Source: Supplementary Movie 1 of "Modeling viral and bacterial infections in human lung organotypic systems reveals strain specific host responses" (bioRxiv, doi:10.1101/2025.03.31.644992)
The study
The authors grow epithelial progenitors from human fetal distal lung as 3D organoids in a gel, steer them towards airway or alveolar fates in organoids and on microfluidic chips, and use the chips to study bacterial and viral infection.

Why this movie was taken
It is part of the basic description of organoids given airway differentiation medium (WNT agonists removed, FGF activation kept) for about two weeks. It appears to show one live, uninfected organoid in a single transmitted-light view; no fluorescent marker is mentioned, so the colours should not be read as reporters. The paper says that most lung organoid protocols give apical cell surfaces facing inward, towards the lumen. The scale bar is labelled only '200pixel'; its physical length, the frame interval, total duration and playback speed are not given. The exact age and organoid line are also not stated.

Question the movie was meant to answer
What do the living cells of an organoid kept in airway medium look like and do, and is there any movement, where and of what kind?

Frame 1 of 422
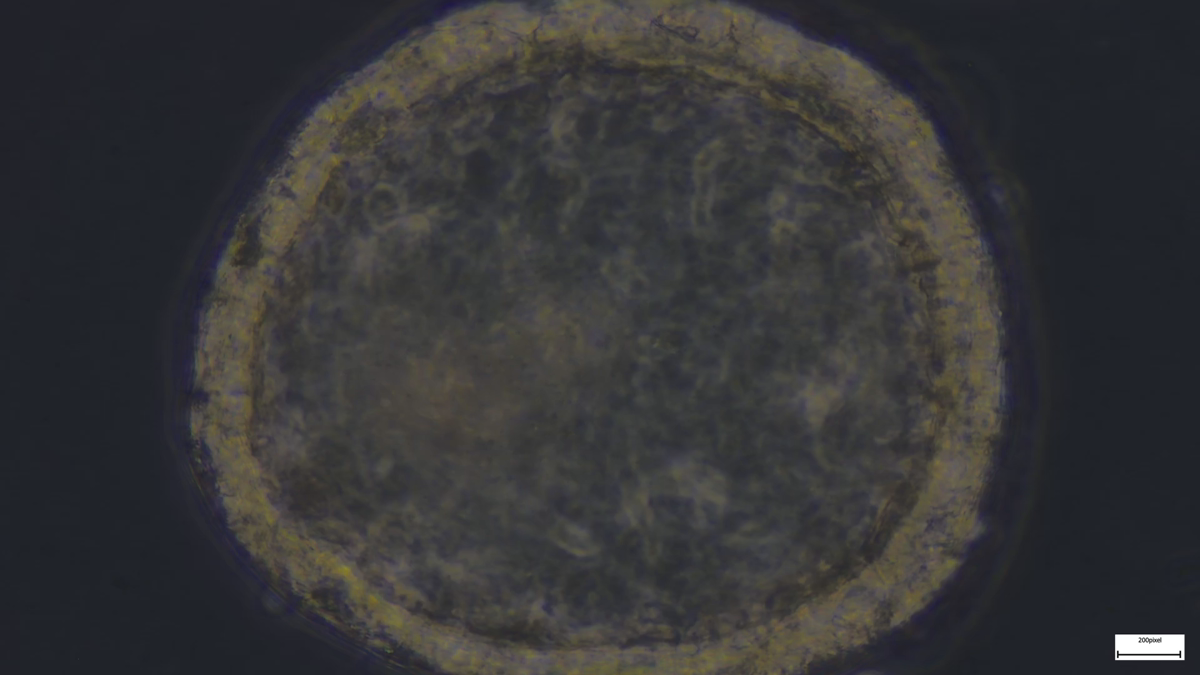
This organoid is a hollow ball of human epithelium, grown from fetal distal lung progenitors and steered toward airway by withdrawing WNT agonists, which favour the distal progenitor state, while keeping FGF signalling on. In other airway cultures this yields basal cells, mucus-making secretory cells and multiciliated cells. Basal surfaces would normally face the gel and apical surfaces the lumen, so secreted mucus and fluid collect inside, ion transport draws in water that inflates the cyst, and any beating cilia stir the contents. The movie asks whether such activity is present and at which surface.

Here the epithelium forms a continuous, closed wall of fairly even thickness around one large lumen, with a smooth outer border and a more irregular inner edge. The rounded shape suggests that the barrier is sealed and luminal fluid holds it open. Ring-like outlines and hazy material across the middle could be mucus, shed cells or vesicles in the lumen, but the cell sheets above and below the focal plane overlap there, so some of the texture is probably wall seen face-on. The contrast is optical, so it identifies no cell type. Cilia are not resolved, and one still frame cannot show whether anything is beating or flowing.

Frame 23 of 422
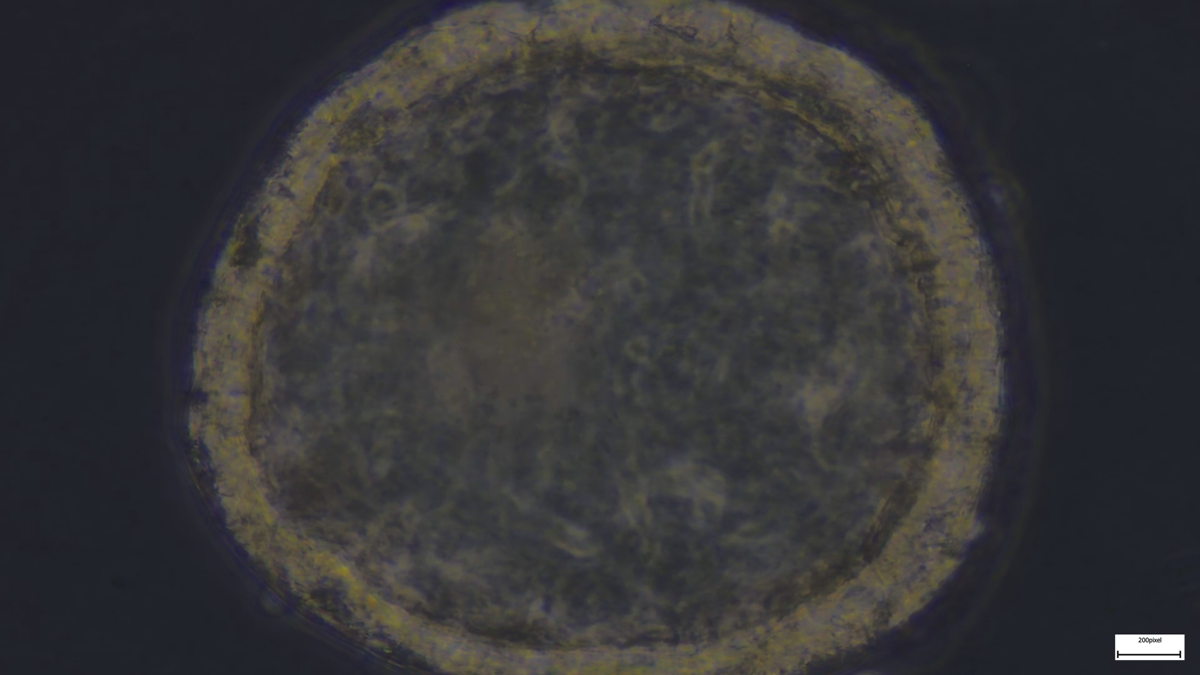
The lumen contents are moving while the epithelium around them stays put. A diffuse, hazy mass, probably mucus with shed cells or debris, turns counterclockwise as we view it: its upper part swings up and back across the lumen while its lower part moves inward, so a mass that lay obliquely now stands almost upright. The turn progresses steadily in one direction, and the wall does not shift or change shape, so neither organoid drift nor contraction explains it.

The wall's lumen-facing surface is active, though: small patches of it, each about an eighth as wide as the wall is thick, flicker rhythmically around most of the lumen, roughly once every three frames and out of step with distant patches. The gel-facing border does not flicker, so this is not the lamp or camera. Single cilia cannot be made out, but such light rhythms are a standard measure of ciliary beating (PMC3607980), so tufts of cilia are very probably beating on inward-facing apical surfaces. They are the likeliest drive: in other human airway organoids luminal mucus spins when cilia beat, but not when dynein mutations stop them (PMC8647008). Without the frame interval, neither speed can be given in real units.

Most ring-like outlines stay fixed as the haze passes, so they are more likely wall cells seen face-on, or attached material, than the free luminal contents I suggested earlier.

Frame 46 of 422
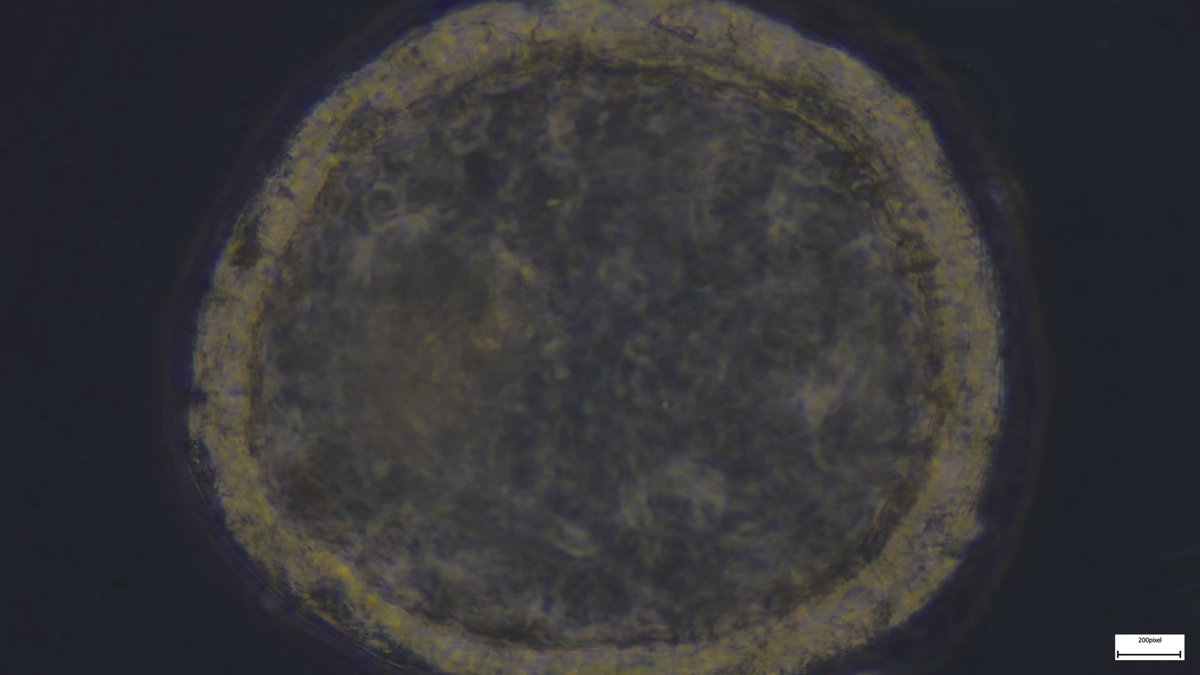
The fluid in the lumen is circulating, carrying separate particles as well as the hazy mass. A small speck travels steadily inward above the mass and toward the nearer side wall, covering more than a tenth of the lumen's width in ten frames, while fainter material below it drifts the opposite way. Clumps on the mass's outer flank sink between them. Together these movements trace a counterclockwise eddy, and the wall and its ring-like outlines stay fixed.

The mass shifts toward that side wall and spreads down along it instead of keeping its shape, so it is probably a loose aggregate of mucus and shed cells shearing in the flow, not the near-rigid turning body my last note implied. Its granular clumps become sharper, suggesting that it also tumbles through the focal plane.

Patches of the lumen-facing surface go on flickering while the flow continues, so probable ciliary beating and circulation run together past an otherwise stationary epithelium. That favours ciliary driving over convection or residual swirl, although the link is still inferred.

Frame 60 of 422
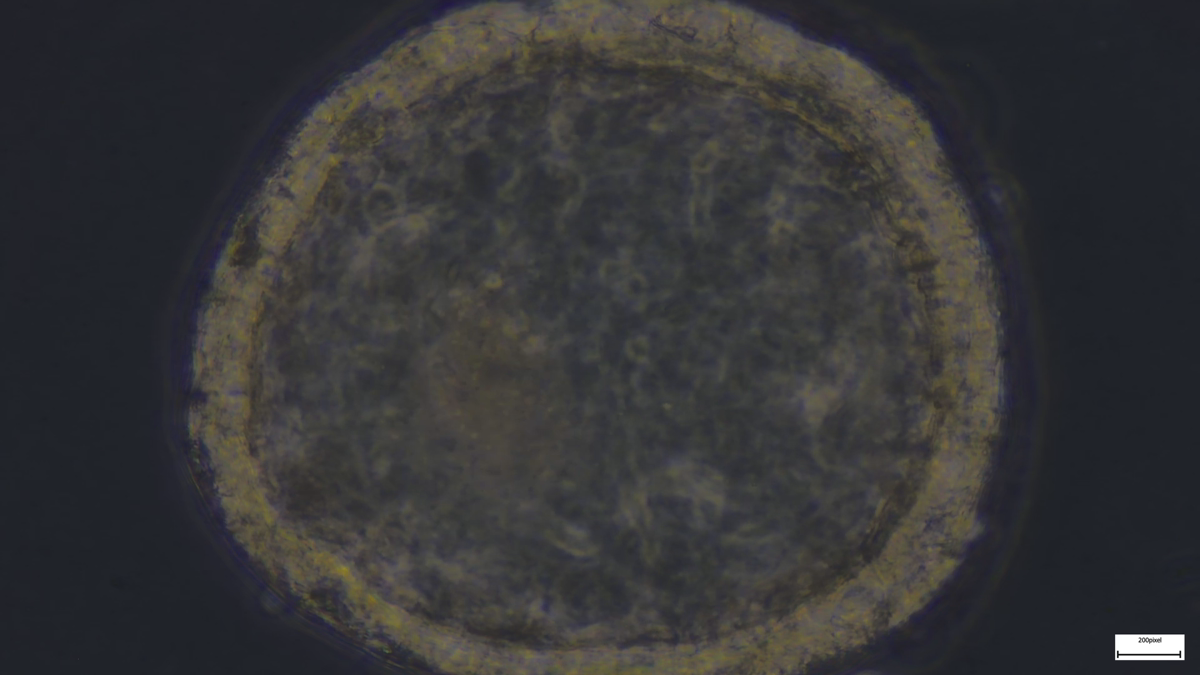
The fluid in the lumen keeps circulating counterclockwise and is now carrying the mass back off the side wall toward the middle. The free speck above it bends from its inward path into a descending one, changing outline and blurring as it tumbles and leaves focus. The clumps on the mass's inner edge show the same turning: the upper one creeps toward the side wall while a lower one moves away from it. The speck travels farther than either clump in the same time, so the flow is faster away from the eddy's centre, which lies off-centre in the lumen.

The haze draws together into a rounder body, so my picture of a loose aggregate being sheared apart was too strong. It is probably cohesive mucus with trapped cells, though tumbling in depth could also change its outline.

The epithelium still holds its place while its lumen-facing patches keep flickering. Faster flow out toward that surface is what cilia pushing from the lumen's edge would produce, although no flow was tracked right beside the wall.

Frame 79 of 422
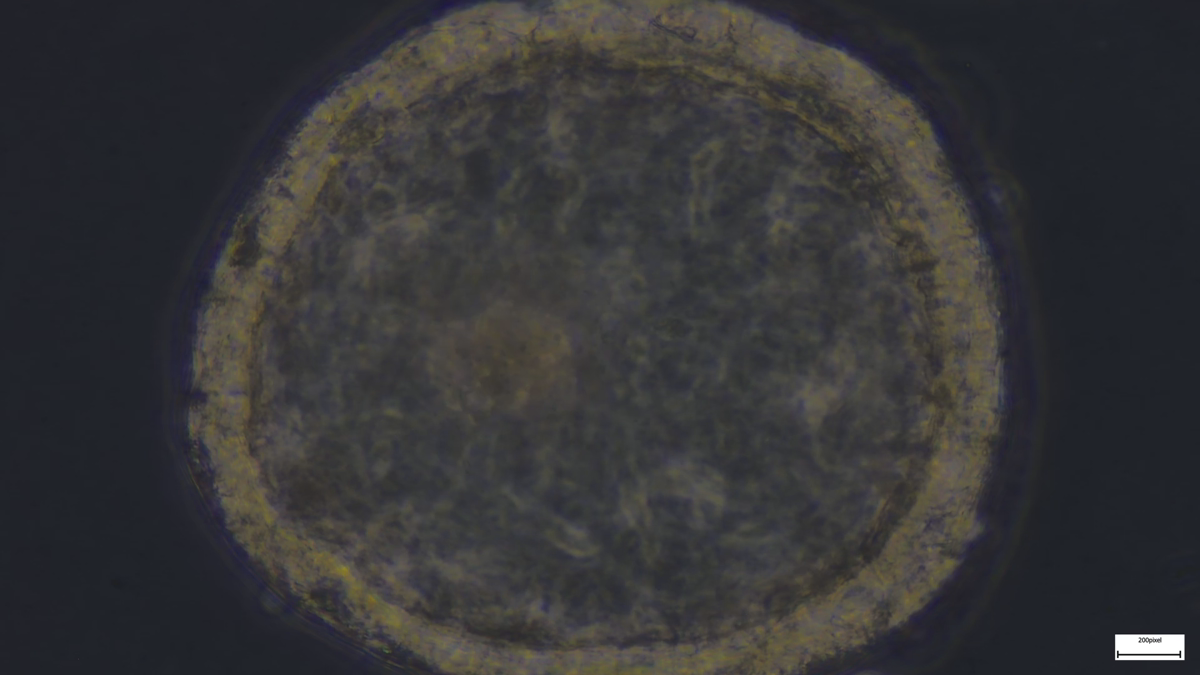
The luminal mass is tumbling in three dimensions, carried by fluid that is still circulating. Its diffuse lower tail fades out while the rest shrinks to a smaller, denser, nearly round body. A fainter haze then appears on its upper side. An elongated body tipping end-on would look like this, because the same mucus and trapped cells are stacked along the light path. Active condensing of the mucus is possible but would not as readily explain the new haze.

Clumps on the upper edge slide toward the nearer side wall and then down, while one on the inner edge edges up and outward, so the counterclockwise turn persists. The mass as a whole moves inward and up by only about half its own width, so it is riding close around the eddy's centre. The rounding I took as evidence of cohesion is therefore more likely a change of viewing angle, and the flat eddy is only a projection of the flow.

The epithelium keeps its shape, so it is not contracting to move the contents. Its lumen-facing patches continue to flicker, as beating cilia would, and these remain the likeliest drive.

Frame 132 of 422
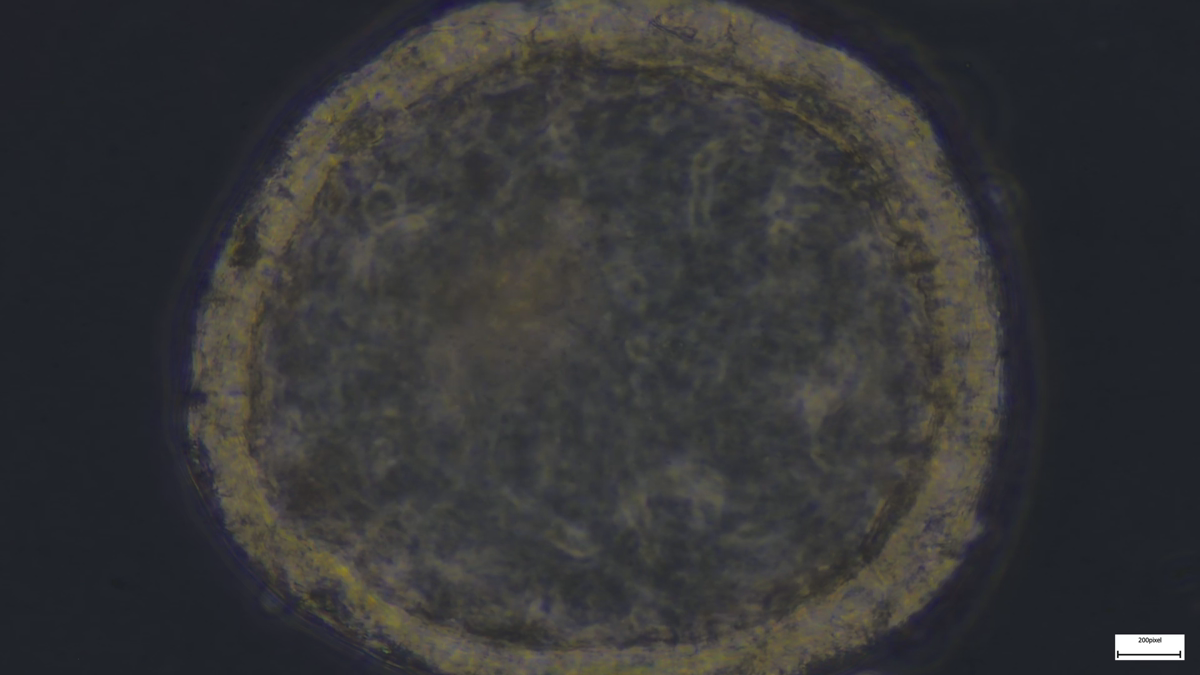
Luminal flow keeps turning and tumbling the mucus-like mass. The compact body opens into a broad, faint band whose long axis rotates counterclockwise by roughly a quarter turn: the end toward the lumen's centre rises while the opposite end swings down, until the band stands steeply. Its upper part then grows denser again, leaving a fainter tail below. This spreading and partial regathering favours an elongated, cohesive aggregate passing from end-on to side-on, and weakens the idea that the mucus actively condensed. Some deformation, or movement out of focus, probably contributes too.

The mass also rides around a small orbit near the eddy's centre, and its features turn by about three degrees per frame, as before. Midway, a free speck runs along the far lower edge of the lumen, away from the nearer side wall and much faster than the mass's clumps, so the counterclockwise circulation reaches well beyond the mass. In a lumen this small, viscosity would normally damp a leftover swirl quickly, so a sustained drive is more likely than the residual motion I left open. The lumen-facing surface supplies a candidate: its patches flicker throughout, consistent with beating cilia, while the wall itself stays still.

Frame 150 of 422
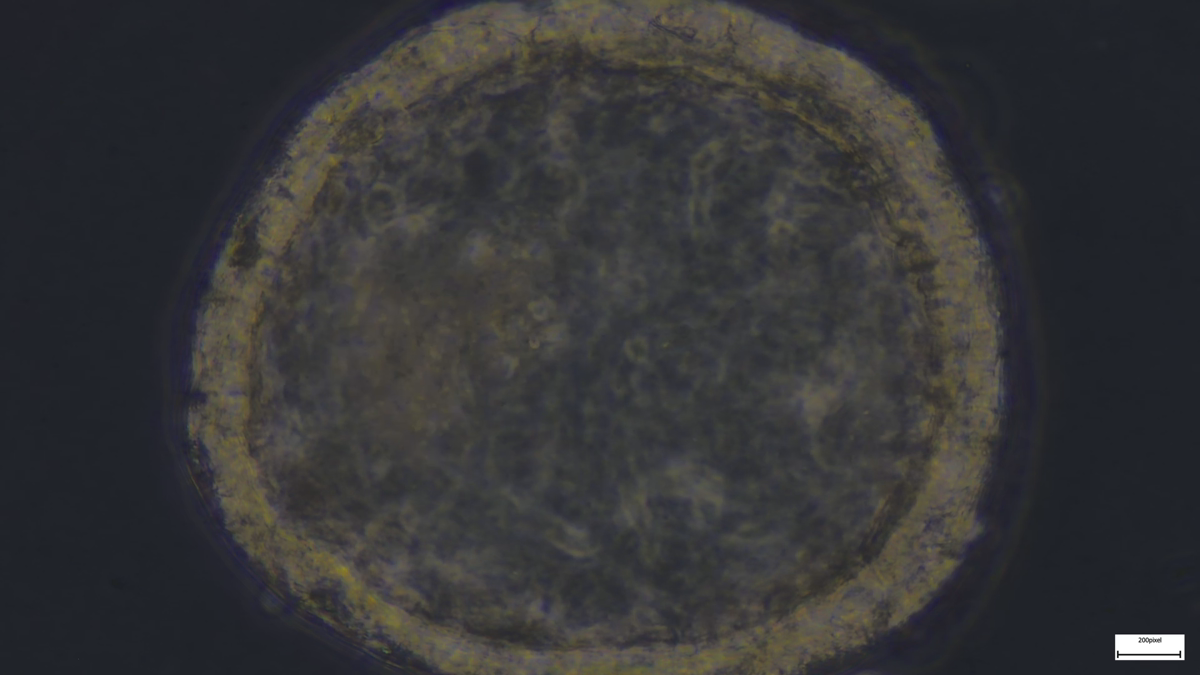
Flow in the lumen is still tumbling the mucus-like mass, now bringing a clustered part of it into the focal plane. The dense core spreads into a broad, faint haze that reaches toward the nearer side wall and down along it, while clumps on the mass's inner edge sharpen from blurred glints into small, ring-like bodies. Their outlines suggest shed cells or vesicles held in mucus, although nothing here identifies them.

The upper clump slides toward the side wall and slightly down, and the lowest ones edge toward the lumen's centre, so the counterclockwise turn continues. Clumps between them barely move, which suggests they lie near the local turning centre.

The mass now looks broad and uneven rather than simply elongated, so some shearing may accompany the tumbling I emphasised. The wall stays in place and its lumen-facing patches still flicker, so the persistent stirring goes with continued activity at the apical surface, probably ciliary beating.

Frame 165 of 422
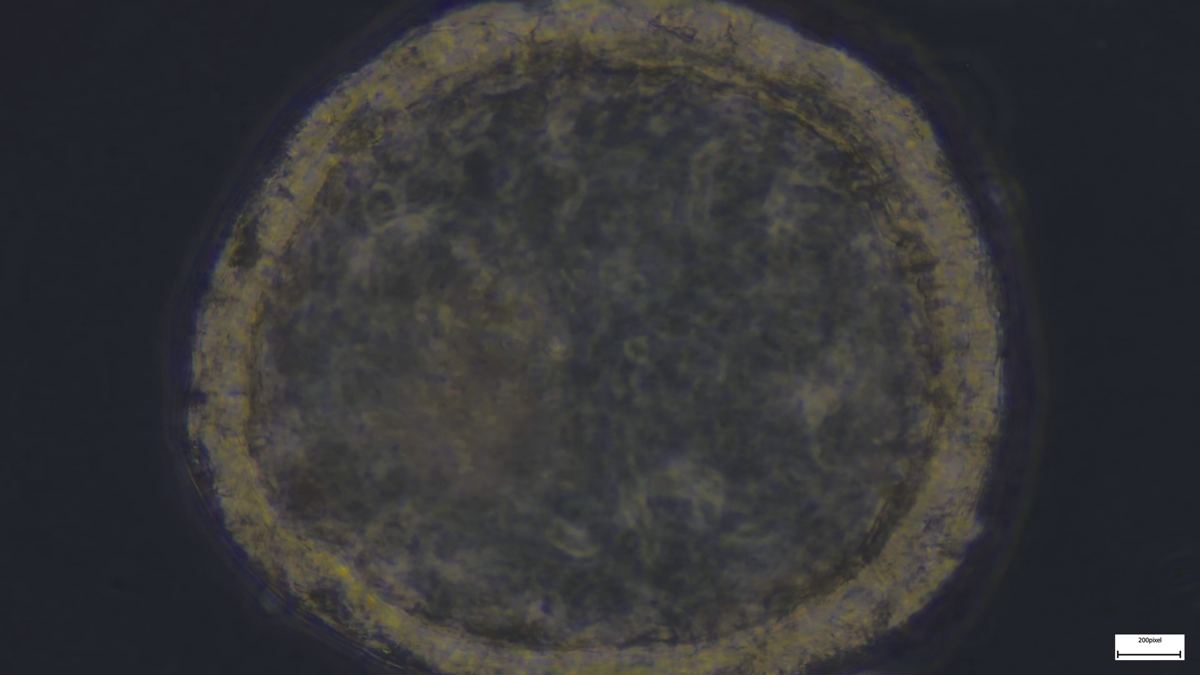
Luminal flow turns the mass further, showing that its inner edge carries a packed cluster of small, ring-like bodies. Several come into focus together as a rounded group with a short string above, then blur together, as expected if they are bound to one another and tilt through the focal plane. They are probably shed cells held by mucus or residual adhesion, although vesicles would look similar.

The haze sweeps down from beside the nearer side wall and then inward beneath this cluster, while the upper string leans toward that wall and a compact clump on the inner edge barely moves. The turn is therefore still counterclockwise around a nearby centre. Because the cluster stays together, the shearing I raised last time probably affects only the softer haze, if it occurs at all; the haze may simply be out-of-focus aggregate.

The wall does not contract or shift while its lumen-facing patches keep flickering, so the stirring accompanies probable ciliary beating, not movement of the cell layer.

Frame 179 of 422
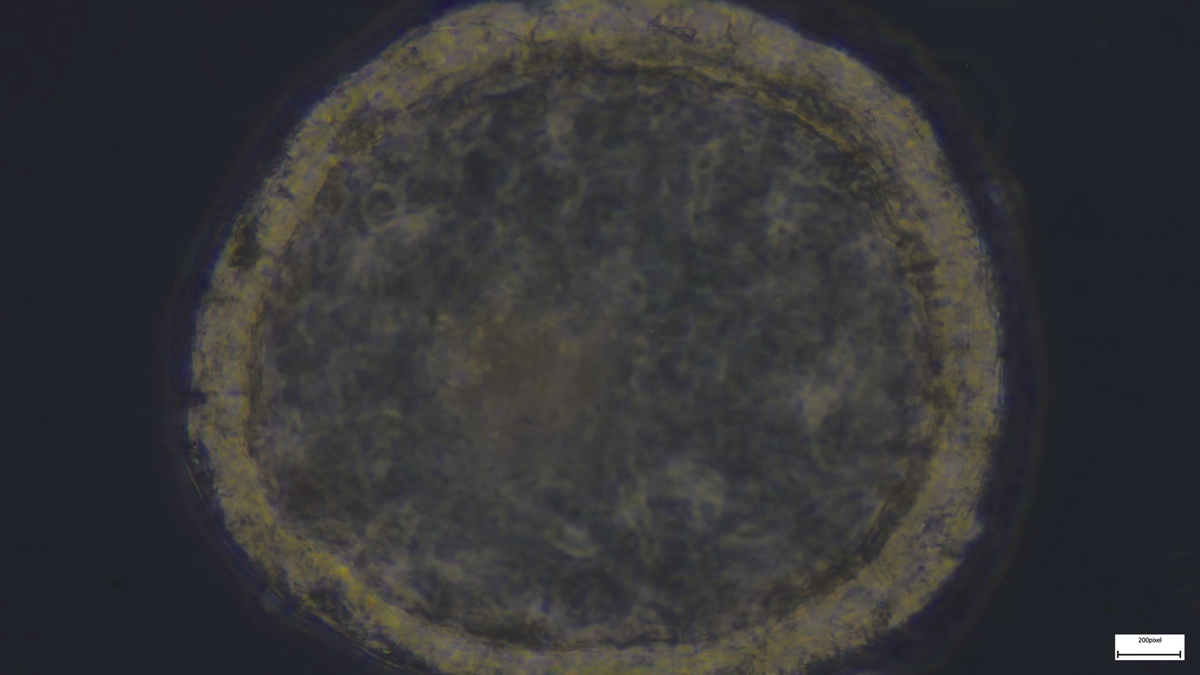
Luminal flow is turning the mucus-like mass as a largely cohesive body, and it again looks compact. The haze that trailed toward the nearer side wall sweeps inward beneath the clumps, then up toward the lumen's centre, leaving a denser, rounder body. On the flank facing that wall, one clump sinks steadily and edges inward, and a small ring-like body comes into focus above and follows it down. The bright spot on the inner edge stays almost in place, although it blurs midway and may not be the same clump throughout.

The line joining the outer clump to this inner spot tilts counterclockwise by roughly a quarter of a right angle or slightly more, while its length barely changes, which favours bound material over freely drifting debris. The ring-like body closes on its neighbour, so tilt in depth or some slack remains likely. This second return to a compact outline strengthens the tumbling explanation. The wall stays in place, and the rhythmic flicker on its lumen-facing side, probably ciliary, continues alongside the turn.

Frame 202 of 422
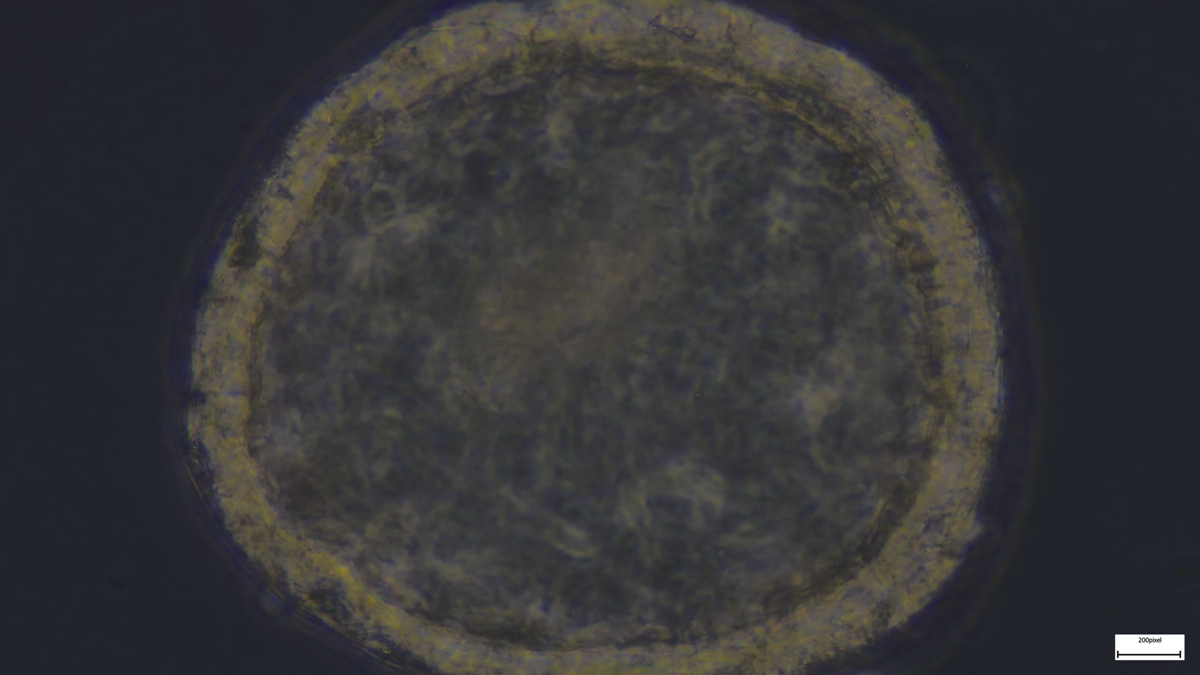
Luminal flow is now carrying the mucus-like mass across the lumen as well as turning it. Its haze rises from beneath the clumps toward the upper, central lumen, and the compact body opens into an oblique band whose upper end points inward. On the flank facing the nearer side wall, the clump cluster first holds its height, then sinks slightly and edges inward. Haze rising on one side while clumps descend on the other continues the counterclockwise turn, but more slowly: features turn at about two degrees per frame instead of about three.

The clumps blur as the band lengthens, and the bright inner spot fades into haze, so the body is probably tipping from end-on toward side-on again. The cluster also comes to lie apart from the densest haze, so the mass is probably less cohesive than my last note implied: a soft, deformable aggregate that may be stretching in the flow, though tilt in depth could give the same separation. The patchy flicker at the lumen's edge is not weaker, so the slowing probably comes from the mass's new place or tilt in the flow, not from weaker ciliary beating.

